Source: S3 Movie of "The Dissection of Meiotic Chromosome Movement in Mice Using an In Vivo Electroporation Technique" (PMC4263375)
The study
The authors inject plasmids into the testes of live mice and electroporate them, then film spermatocytes from those testes to study telomeres, chromosomes and the cytoskeleton in different sub-stages of meiotic prophase I.

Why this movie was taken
It is the leptotene/zygotene example in a set of movies covering several sub-stages. The cell is a wild-type spermatocyte from a 14-day-old male, with no drug mentioned, imaged 24 h after electroporation at 33°C in a dish coated with Cell-Tak to stop whole cells rotating. Green is both GFP-TRF1 (telomeres, seen as foci) and GFP-SCP3 (chromosome axes, faint at this stage); they share one colour. Blue is Hoechst, DNA; its intensely stained regions are pericentromeric heterochromatin. Single panel, one frame every 7 s for about 4 min. Stacks of 7-12 optical sections 1 µm apart were taken; whether each frame is a projection or one section is not stated. No clock or scale bar is visible.

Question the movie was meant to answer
What, if any, motion do the telomeres and the chromatin as a whole show at this stage over a few minutes?

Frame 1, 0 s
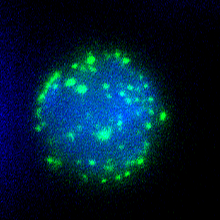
This is a single mouse spermatocyte nucleus in early meiotic prophase, when each of its 40 chromosomes builds a protein axis and begins searching for its homologue. From other work, telomeres at this stage attach to the inner nuclear envelope, where SUN1 or SUN2 and KASH5 bridge the two membranes and couple them to dynein on cytoplasmic microtubules [PMC10071310]. Pulling on chromosome ends can thereby move whole chromosomes, which is thought to help homologues meet and to resolve entanglements. With the cell stuck down to limit whole-cell rotation, the movie asks whether telomeres move individually, or whether the chromatin turns together.

At the start, the telomeres are spread widely around the nucleus. Many GFP-TRF1 foci line the edge of the Hoechst-stained DNA, as expected for envelope attachment; those over the interior may sit on the upper or lower envelope if this is a projection. They are not gathered into one tight bouquet. Roughly 50-60 foci stand clear of the noise, against 80 chromosome ends before pairing, so some telomeres are probably clustered, too faint or out of focus. The larger patches and the streak along the left edge could be telomere clusters or GFP-SCP3 accumulations, since both share a channel. The streak lies against a Hoechst-bright patch, probably pericentromeric heterochromatin. One frame cannot reveal motion.

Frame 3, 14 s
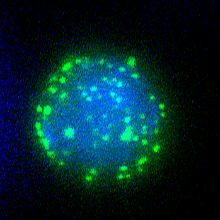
The whole nucleus is turning, carrying telomeres and chromatin together. GFP-TRF1 foci on opposite sides travel counterclockwise around the periphery, by roughly 40-60° in 14 s, and the Hoechst-rich regions shift the same way while the nuclear outline stays in place. That shared direction is not what independent telomere tugs would give. Probably dynein pulls on many envelope-attached chromosome ends, with enough net bias to swing the linked chromatin as one mass. Cell-Tak makes rolling of the entire cell less likely, but with no cytoplasmic marker I cannot exclude it.

The turn is not perfectly rigid. Two large neighbouring foci stay close for the first 7 s, then appear to separate to more than twice their spacing, if I have matched them correctly. This could be local telomere movement, or a tilted rotation changing their projected distance. The edge streak now breaks into separate foci, favouring a row of telomeres over a SCP3 aggregate.

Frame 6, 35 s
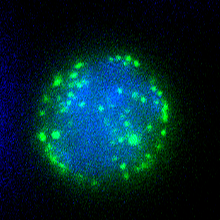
The nucleus keeps turning counterclockwise but far more slowly than in the opening seconds, as if the net pull on its chromosome ends has weakened. Hoechst-stained chromatin advances only about 10, 8 and then 6° in successive 7 s intervals. From 14 to 21 s some upper telomeres appear to sweep counterclockwise, while two large interior foci shift together by a different path. From 21 to 28 s telomeres on the right and lower right barely advance, and the large focus inside the left flank drifts back, although the bulk chromatin still creeps forward. Then foci on the right, lower-right and lower-left rim advance again by roughly 10-20°. A shifting balance among dynein-driven attachments would probably let the rim pause and restart in this way, though these frames cannot identify the motor.

The last interval also argues against a rigid, flat turn. The two large foci, nearly constant in spacing until 28 s, move apart as one travels far and the other barely moves. Either the chromatin yields locally or the nucleus tilts. On the right flank, foci merge into a streak, but crowding in the image could look like clustering. Seven-second gaps leave some identities uncertain.

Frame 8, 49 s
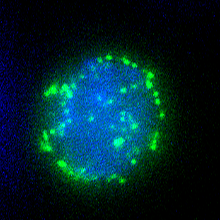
The nucleus keeps turning counterclockwise, this time without a stall, and its chromatin is distributed unevenly beneath the envelope. Telomeres on the right flank climb while those on the lower left slide down and along the bottom, each covering roughly 30-35° in 14 s if matched correctly; bulk chromatin turns about 28°. The right-flank streak appears to resolve into separate foci, which favours crowding over stable clustering.

Several interior foci instead drift left and then down, and the large one below centre also moves left, against the turn of the rim. Such foci could ride the upper or lower envelope of a nucleus turning about a tilted axis, or move independently.

By 49 s, a chromatin-poor gap along the left flank, already present at 42 s, looks like an indentation edged by an inner row of telomeres. Clusters above and below it remain near the usual envelope radius. The chromatin may therefore be set back from the envelope there, or the envelope may fold inward through uneven pulling; without an envelope marker, the frames cannot decide.

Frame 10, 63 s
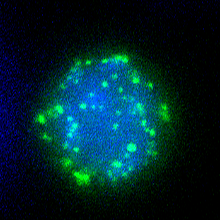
The nucleus is still turning counterclockwise and speeds up in the second 7 s, fitting a fluctuating net pull. If matched correctly, the lower-left telomere cluster swings about 45° to the bottom and the upper-right group about 30° to the top, each moving farther after 56 s than before it. The upper-left cluster advances only about 30°, so the gap between it and the lower-left one widens. The rim therefore stretches or tilts as it turns.

The chromatin-poor gap persists but shifts from the left flank toward the lower left with the turn, as do the clusters beside it. It is therefore carried by the nucleus rather than held at one place by an outside obstacle. On the right, a telomere cluster now also sits outside the main Hoechst-stained mass, beyond an inner row of foci. Outward pulling on chromosome ends could do this, though chromatin set back from the envelope or overlapping depths could look similar.

The large focus below centre, which had opposed the turn, now moves outward and then upward with it. Its opposition was transient, not a steady counter-rotation. The brightest central Hoechst patch barely shifts, perhaps because it lies near the rotation axis.

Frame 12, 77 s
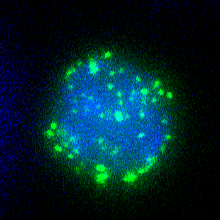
The nucleus keeps turning counterclockwise, slowly to 70 s and faster after it, and chromosome ends over its face now move very differently from those on its rim. If matched correctly, the left-flank telomeres slide down, the bottom clusters move right and the right-flank group climbs, mostly by 15-25° in all; bulk chromatin turns about 7° and then 18°.

If matched correctly, the large focus that had begun to follow the rim instead crosses up and inward to near the nuclear centre, accelerating as it goes. Its neighbour moves to the bottom edge, so their spacing nearly triples. A flat, rigid turn cannot do this. A roll about a tilted axis could carry one focus across the upper or lower envelope, but dynein pulling the two ends along different microtubules would also fit.

At the lower right, a curved row of telomeres arrives with a Hoechst-bright patch, having been carried round from the bottom, while the chromatin-poor gap moves from the lower left to the bottom. These shape changes therefore mostly reflect an uneven nucleus turning, rather than deformation and recovery. The bottom cluster resolves into two foci, through separation or another focus arriving.

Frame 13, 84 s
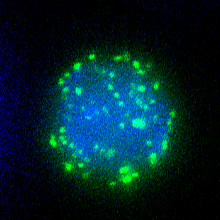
The nucleus keeps turning counterclockwise at about the pace of the previous 7 s, but its lower side now leads. If matched correctly, the paired telomere clusters at the bottom swing about 25° rightward while keeping their spacing, and rim foci on the lower right advance by about as much, whereas telomeres on the left and top appear to advance only about 10-17° and bulk chromatin about 14°. Net pull therefore probably varies around the envelope, though tilt could contribute.

Telomeres over the face do not share this motion. The large central focus reverses its inward course and heads right and slightly down, apparently with a smaller neighbour, while a string of foci just above it hardly moves. The still foci could sit near a tilted rotation axis, but the abrupt change in speed over a short distance is harder to explain by rigid turning. Probably the two groups lie on opposite envelope faces, or some ends are pulled separately.

The chromatin-poor gap is now at the bottom, where the paired clusters lie beyond the Hoechst edge. These ends thus travel over a part of the nucleus with little chromatin beneath them.

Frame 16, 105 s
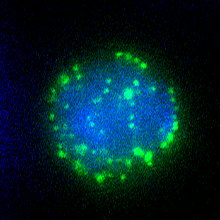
The nucleus is still turning counterclockwise, but its drive falls away: bulk chromatin turns only about 3-6° in each 7 s, and by 98-105 s the rim only creeps. If matched correctly, the lower-left rim cluster moves about 15° by 91 s, then only 5-7° per frame. A long, shallow dip in the net pull is likely.

The large focus over the face now goes with the turn, running up and then left before almost stopping after 98 s. Its earlier opposition was therefore another passing excursion.

The paired clusters at the bottom swing rightward and also inward across the nucleus until 98 s, still close together, then slip back outward while the right-flank row creeps onward. The steady spacing suggests they are linked or pulled as a unit. Tilt could explain the inward run, but opposite motion of near neighbours favours local pulling or elastic recoil of the chromatin. The bright Hoechst patch against the right-flank row can be followed back along the bottom to the patch beside the left-edge streak at 0 s. It is perhaps heterochromatin near the telomeres, since mouse centromeres sit close to one chromosome end.

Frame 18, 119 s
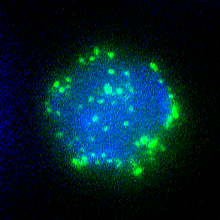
The nucleus recovers from its stall at once and keeps turning counterclockwise, so the pause near 105 s was another dip in net pull. If matched correctly, a bottom telomere cluster moves about 17-20° along the rim in each 7 s, while the upper-right foci climb and the top row sweeps left. The large focus over the face also restarts, going up and left, then left beside a neighbour.

The turn is still uneven. The paired clusters at lower right run inward until 112 s, then nearly stop while the bottom cluster continues; they stay close, but their axis swings back and forth. This suggests two linked but separately tugged ends, although tilt could mimic it. The notch in the Hoechst-stained mass around them is the chromatin-poor gap, now carried round to the lower right. Its lower edge also flattens along a row of telomeres with clusters at both ends, probably a local deformation.

The bright Hoechst patch travels upward with the right-flank telomeres, supporting its identity as their neighbouring heterochromatin.

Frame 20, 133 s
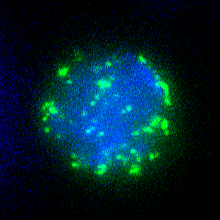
The nucleus keeps turning counterclockwise, but its two sides no longer speed up together. If matched correctly, the top telomeres sweep about 20° and the left-flank cluster about 15° by 126 s, then both slow to 8-10°. The right-flank row does the reverse, creeping about 5° before climbing 10-15°. Net pull therefore probably varies around the envelope as well as over time, with elastic chromatin letting one side lag.

The bottom shows the mismatch best: the lower-left cluster slides right while the next cluster almost stalls, so their spacing falls from 119 to 133 s. Tilt could contribute. The lower-right pair climbs and spreads into an oblique line of foci reaching the rim, so any link between them is loose at most. The two large foci over the face end as one broad patch, through contact or overlap in depth.

The Hoechst-stained mass, flat along the bottom at 119 s, now extends down to the moving cluster, while lower-right chromatin stays sparse. The bright Hoechst patch again climbs with its right-flank telomeres.

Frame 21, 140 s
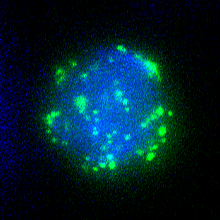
The nucleus turns faster again, still counterclockwise, but the pull on its chromosome ends remains uneven. If matched correctly, the upper-right telomeres sweep about 20-25° toward the top and the lower-right clusters climb by about as much, while the left-flank cluster slides down only about 10°. The right side, which lagged earlier, therefore now clearly leads, supporting a pull that varies around the envelope, though tilt could contribute.

At the bottom, the trailing telomere group again closes on the slower one ahead, and foci crowd together. The lower-right clusters still lie beyond the main Hoechst-stained mass.

The fused patch over the face makes the largest move, left and down by roughly a quarter of the nuclear diameter. It stays one patch, so its foci probably share an envelope face and may be in contact; overlap at different depths is now less likely. Near the centre, a small pair apparently drifts up and left instead, so the face, too, does not move as a flat, rigid disc.

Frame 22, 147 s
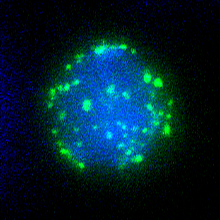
The nucleus surges counterclockwise, in one of its fastest turns since the opening seconds, so the pull on its chromosome ends is again strong and mostly in one direction. If matched correctly, the upper-right telomere row sweeps about 35-50° to the top and the bottom cluster moves about 25-30°, while bright Hoechst-stained chromatin turns about 27°. The leading telomeres therefore probably run ahead of the chromatin behind them. The left-flank cluster, which was lagging, now slides about 35° down. It is probably catching up through elastic chromatin or renewed pulling on that side, so the unevenness is temporary.

Over the face, the fused patch does the opposite: after its large move it almost stops and becomes more compact. Its persistence favours contact between its foci, and its stall during the rim's surge again argues against a flat turn, though it could lie near a tilted axis. The central pair spreads apart as it drifts upward. The oblique line on the right flank is no longer recognizable, suggesting a passing alignment, but seven seconds is too coarse to trace its foci confidently.

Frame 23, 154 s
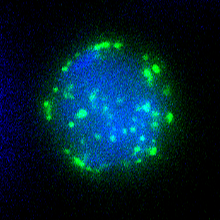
The envelope rim eases out of its surge, but the chromatin within keeps turning almost as fast. If matched correctly, the lower-left, lower-right, left- and right-flank telomere clusters all advance about 10-15°, against 25-50° in the previous interval. Bulk Hoechst-stained chromatin still turns about 22°, and its bright patch swings past the top by about 25°. The pull has probably weakened around the whole envelope while elastic chromatin catches up, though tilt could separate the two rates.

Over the face, the fused patch leaves its near-stall and moves down and slightly outward at about the rim's angular speed, still as one patch. The central pair abruptly turns from its upward drift to run left and down by roughly a sixth to a fifth of the nuclear diameter, with similar spacing. Foci below it shift modestly right, so a tilted turn explains the directions, but the pair's speed so near the centre suggests extra local pulling or rolling.

At the upper right, two large clusters pivot: the outer one overtakes the inner one, which now trails a tail, probably through unequal tugs on neighbouring ends, or tilt.

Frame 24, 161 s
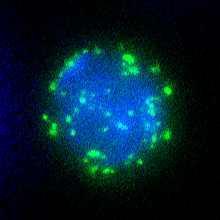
The rim speeds up again, still counterclockwise, so its slower spell at 154 s was another brief dip in net pull. If matched correctly, the upper-right and right-flank telomere clusters sweep about 25-30°, the lower-right cluster about 20°, but the left-flank pair only about 12°. The right side therefore leads again, though tilt could contribute. Bulk chromatin, which had outrun the rim, now turns more slowly, about 16°, so rim and interior are again briefly out of step.

The two large upper-right clusters move together toward the top and inward, while the axis between them swings far more than the rim turns. They stay close, as if linked but separately tugged, and the inner one spreads into several foci. At the upper left, a straight row of telomeres and its Hoechst-bright chromatin have been carried over from the top, so this flat edge travels with the nucleus.

The fused patch over the face has left its place. A bright, elongated cluster now inside the bottom rim could be that patch, after running about a third of the nuclear diameter, or the lower-left rim cluster drawn inward. I therefore cannot tell whether its foci stay in contact.

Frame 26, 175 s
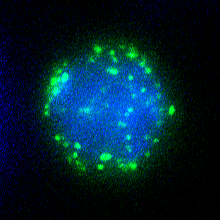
The nucleus keeps turning counterclockwise, but its chromosome ends advance unequally and are now crowding at the upper left. If matched correctly, some upper-right telomeres sweep about 20-27° per frame toward and across the top, while the upper-left and left-flank foci slide down only about 5-10° at first and then about 15°. Bulk chromatin turns about 15° and then 10°. With the upstream foci arriving faster than those ahead leave, the upper-left row becomes a dense group, still beside the Hoechst-bright chromatin it has travelled with. A tilted turn could also compress it in the image. One oblique pair keeps its spacing and orientation from 168 to 175 s, so neighbours can travel as a unit.

Foci from the left face move to the lower-left rim, leaving that face nearly empty, which supports a partial roll about a tilted axis.

The large bottom cluster runs outward, then inward, while drifting right as one patch; local pulling and recoil, or tilt, could explain this. At the right edge, one telomere cluster slows and protrudes beyond the main chromatin, probably another local outward tug.

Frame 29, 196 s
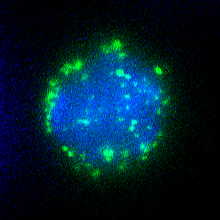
The nucleus advances, slips briefly backward and then recovers, so its net pull is biased counterclockwise rather than strictly one-way. By 182 s most rim telomeres advance about 6-13° and bulk chromatin about 17°. By 189 s the whole nucleus has turned clockwise: rim telomeres on the left, right, top and bottom go back by roughly 3-13°, and Hoechst-stained chromatin by about 11°. The turn then resumes, with chromatin advancing about 19° and the rim mostly 5-15°. Backward motion around the rim and in the chromatin suggests opposing motors briefly prevailed, or strained chromatin and cytoskeleton recoiled; a simple loss of drive would only stop it.

The large bottom cluster rocks right, left and right again, so its wobble partly reflects the whole nucleus. The large upper face focus, however, shifts rightward with the slip and does not return, keeping its motion distinct from the rim's.

The crowded upper-left telomeres slide down as a thinner strip, with Hoechst-bright chromatin alongside, so they stay neighbours. At 196 s clusters protrude at the top and upper right, probably from renewed outward tugging, though tilt could contribute.

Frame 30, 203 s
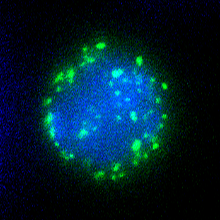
The nucleus regains a strong counterclockwise turn, and for once most telomeres over its face join in, so the pull on chromosome ends is again carrying the chromatin largely as one body. If matched correctly, top and right rim telomeres advance about 14-20°, those on the left flank about 15-25° and the upper-left pair about 12°. Several face foci turn by about 10-20°, and Hoechst-bright chromatin on the left and upper right shifts the same way. The recent backward slip was therefore brief.

Two large clusters still depart from this. The bottom one apparently runs rightward by about a quarter of the nuclear diameter, twice the rim's angular speed, probably through extra local pulling or tilt. The large upper face focus barely moves, and its trailing neighbour closes onto it; contact or overlap in depth could explain that.

The crowded left-flank strip breaks into separate groups, so its telomeres were probably only temporarily compressed, not stably clustered.

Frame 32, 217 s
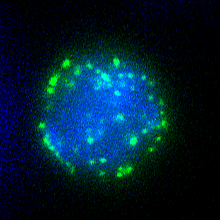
The nucleus keeps turning counterclockwise but is running down: bulk chromatin turns about 10° by 210 s and only about 4° by 217 s, so the net pull is weakening again. The faster motion also passes from the left side to parts of the top and right. If matched correctly, left-flank telomeres slide about 12-15° by 210 s and then 5-7°, whereas top and upper-right clusters advance only 5-8° before sweeping about 13-25°. Tilt could contribute.

Over the face, the upper large focus, nearly still before, now moves left and then down. The large lower-right cluster that had outrun the rim shifts slightly inward and stops while rim foci beside it climb, so its run was transient. Near the centre, foci converge into a loose trio and then one patch, through contact or overlap in depth.

The protruding top draws in, while the lower-left edge straightens along a telomere row still beside Hoechst-bright chromatin. That row has largely stayed together, so the breakup at 203 s was only partial. Telomeres at the lower right lie beyond the Hoechst edge, over a chromatin-poor part of the nucleus.

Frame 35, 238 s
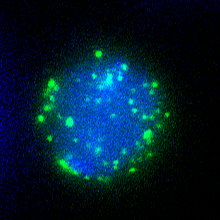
The nucleus stalls and then ends the movie turning counterclockwise again, with its left side prominent at the end. By 224 s the turn has all but stopped: bulk chromatin advances only about 1°, and rim telomeres all around the nucleus stay within about 5° of their places. Yet the upper face patch and the large lower-right cluster jump and largely return by 231 s, so these move while the rim is held, through rocking, local pulling or tilt. Chromatin then turns about 11° by 231 s and 18° by 238 s, and left-flank telomeres advance about 12-20° in that last step, if matched correctly.

Local motion persists. The top cluster moves outward beyond the chromatin and stays there, the lower-right cluster runs out to the rim, and a left-flank pair apparently splits, one focus moving inward by about a fifth of the nuclear diameter. Local pulling or tilt could explain these. The lower-left row stays beside its Hoechst-bright chromatin, now as a compact streak.

Over four minutes, then, the chromatin turns by roughly 420°, more than one full circle and unevenly, with additional telomere movements and no single lasting bouquet. Dynein remains the likely but untested motor here.

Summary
In early meiotic prophase, telomeres attach to the nuclear envelope, where, from other work, SUN1 or SUN2 and KASH5 couple them to dynein on cytoplasmic microtubules [PMC10071310]. In this spermatocyte, GFP-TRF1 foci and Hoechst-stained chromatin turn counterclockwise together from the first frames, by roughly 420° in 238 s, or about 1.7°/s on average. The pace fluctuates: fast by 14 s, slow at 21-35 s and 84-105 s, surging at 140-154 s, slipping backward by about 11° at 189 s, nearly stopped at 217-224 s, then turning again. Probably many chromosome ends are pulled at once, and their changing imbalance turns the linked chromatin.

The mass does not turn as a flat, rigid disc. Foci over the face cross inward, reverse or stop while the rim advances (77-84 s, 140-147 s), and rim and chromatin can differ in rate (140-161 s). The chromatin is also lopsided: a chromatin-poor gap, which looks like an indentation at 49 s, is carried round with the turn to the bottom by 77-105 s and the lower right by 119 s. Local pulling, elastic chromatin and a tilted axis could all contribute to the uneven motion. Telomeres crowd and disperse, but never gather into one lasting bouquet.

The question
Partly answered. The chromatin as a whole clearly turns, persistently but unevenly, through more than one full circle. A Hoechst-bright patch and its neighbouring telomeres can be followed from the left edge at 0 s, along the bottom, up the right, over the top and down to the lower left at 238 s. In one pachytene and one bouquet-stage cell of the same study, filmed at the same rate, chromatin made no comparable sustained turn, with a net change below about 80°. In other work, cultured pachytene spermatocytes mostly wiggle, while zygotene oocytes rotate for long periods in one direction [PMC6096571].

Individual telomere motion is likely but less secure. Divergent foci (63-84, 133-147 s), face patches that jump while the rim is stalled (217-231 s) and unequal rim speeds support it, yet a tilted turn, 7 s gaps and uncertain depth weaken the tracking. Whole-cell rolling is made less likely by Cell-Tak but is not excluded. The motor is untested, and one cell cannot establish what is typical.

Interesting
1. A telomere row stays beside Hoechst-bright chromatin for the whole movie, though its foci crowd and spread and some may be exchanged. It may be several centromere-proximal ends sharing a heterochromatin cluster. The association is fairly sure, its composition unsure. Test by co-imaging a centromere marker, with TRF1 and SCP3 in separate channels.

2. Telomere clusters sit beyond the main Hoechst-stained mass over chromatin-poor gaps that travel with the nucleus (63, 84, 119 s). The telomere outline stays fairly round there, so chromatin set back from the envelope explains much of this; outward pulling may add local bulges. Confidence is moderate, because faint chromatin or overlapping depths could mimic it. Test with an envelope marker and fast volumetric imaging, with and without microtubule depolymerization.

3. The turn keeps one direction, and resumes it after slipping backward at 189 s and stalling at 224 s. An asymmetric microtubule array may bias the pull, with elastic recoil producing the slip. The direction is clear here; the cause is a guess. Test by imaging microtubules and an immobile cytoplasmic reference in many cells, then acutely inhibiting dynein.

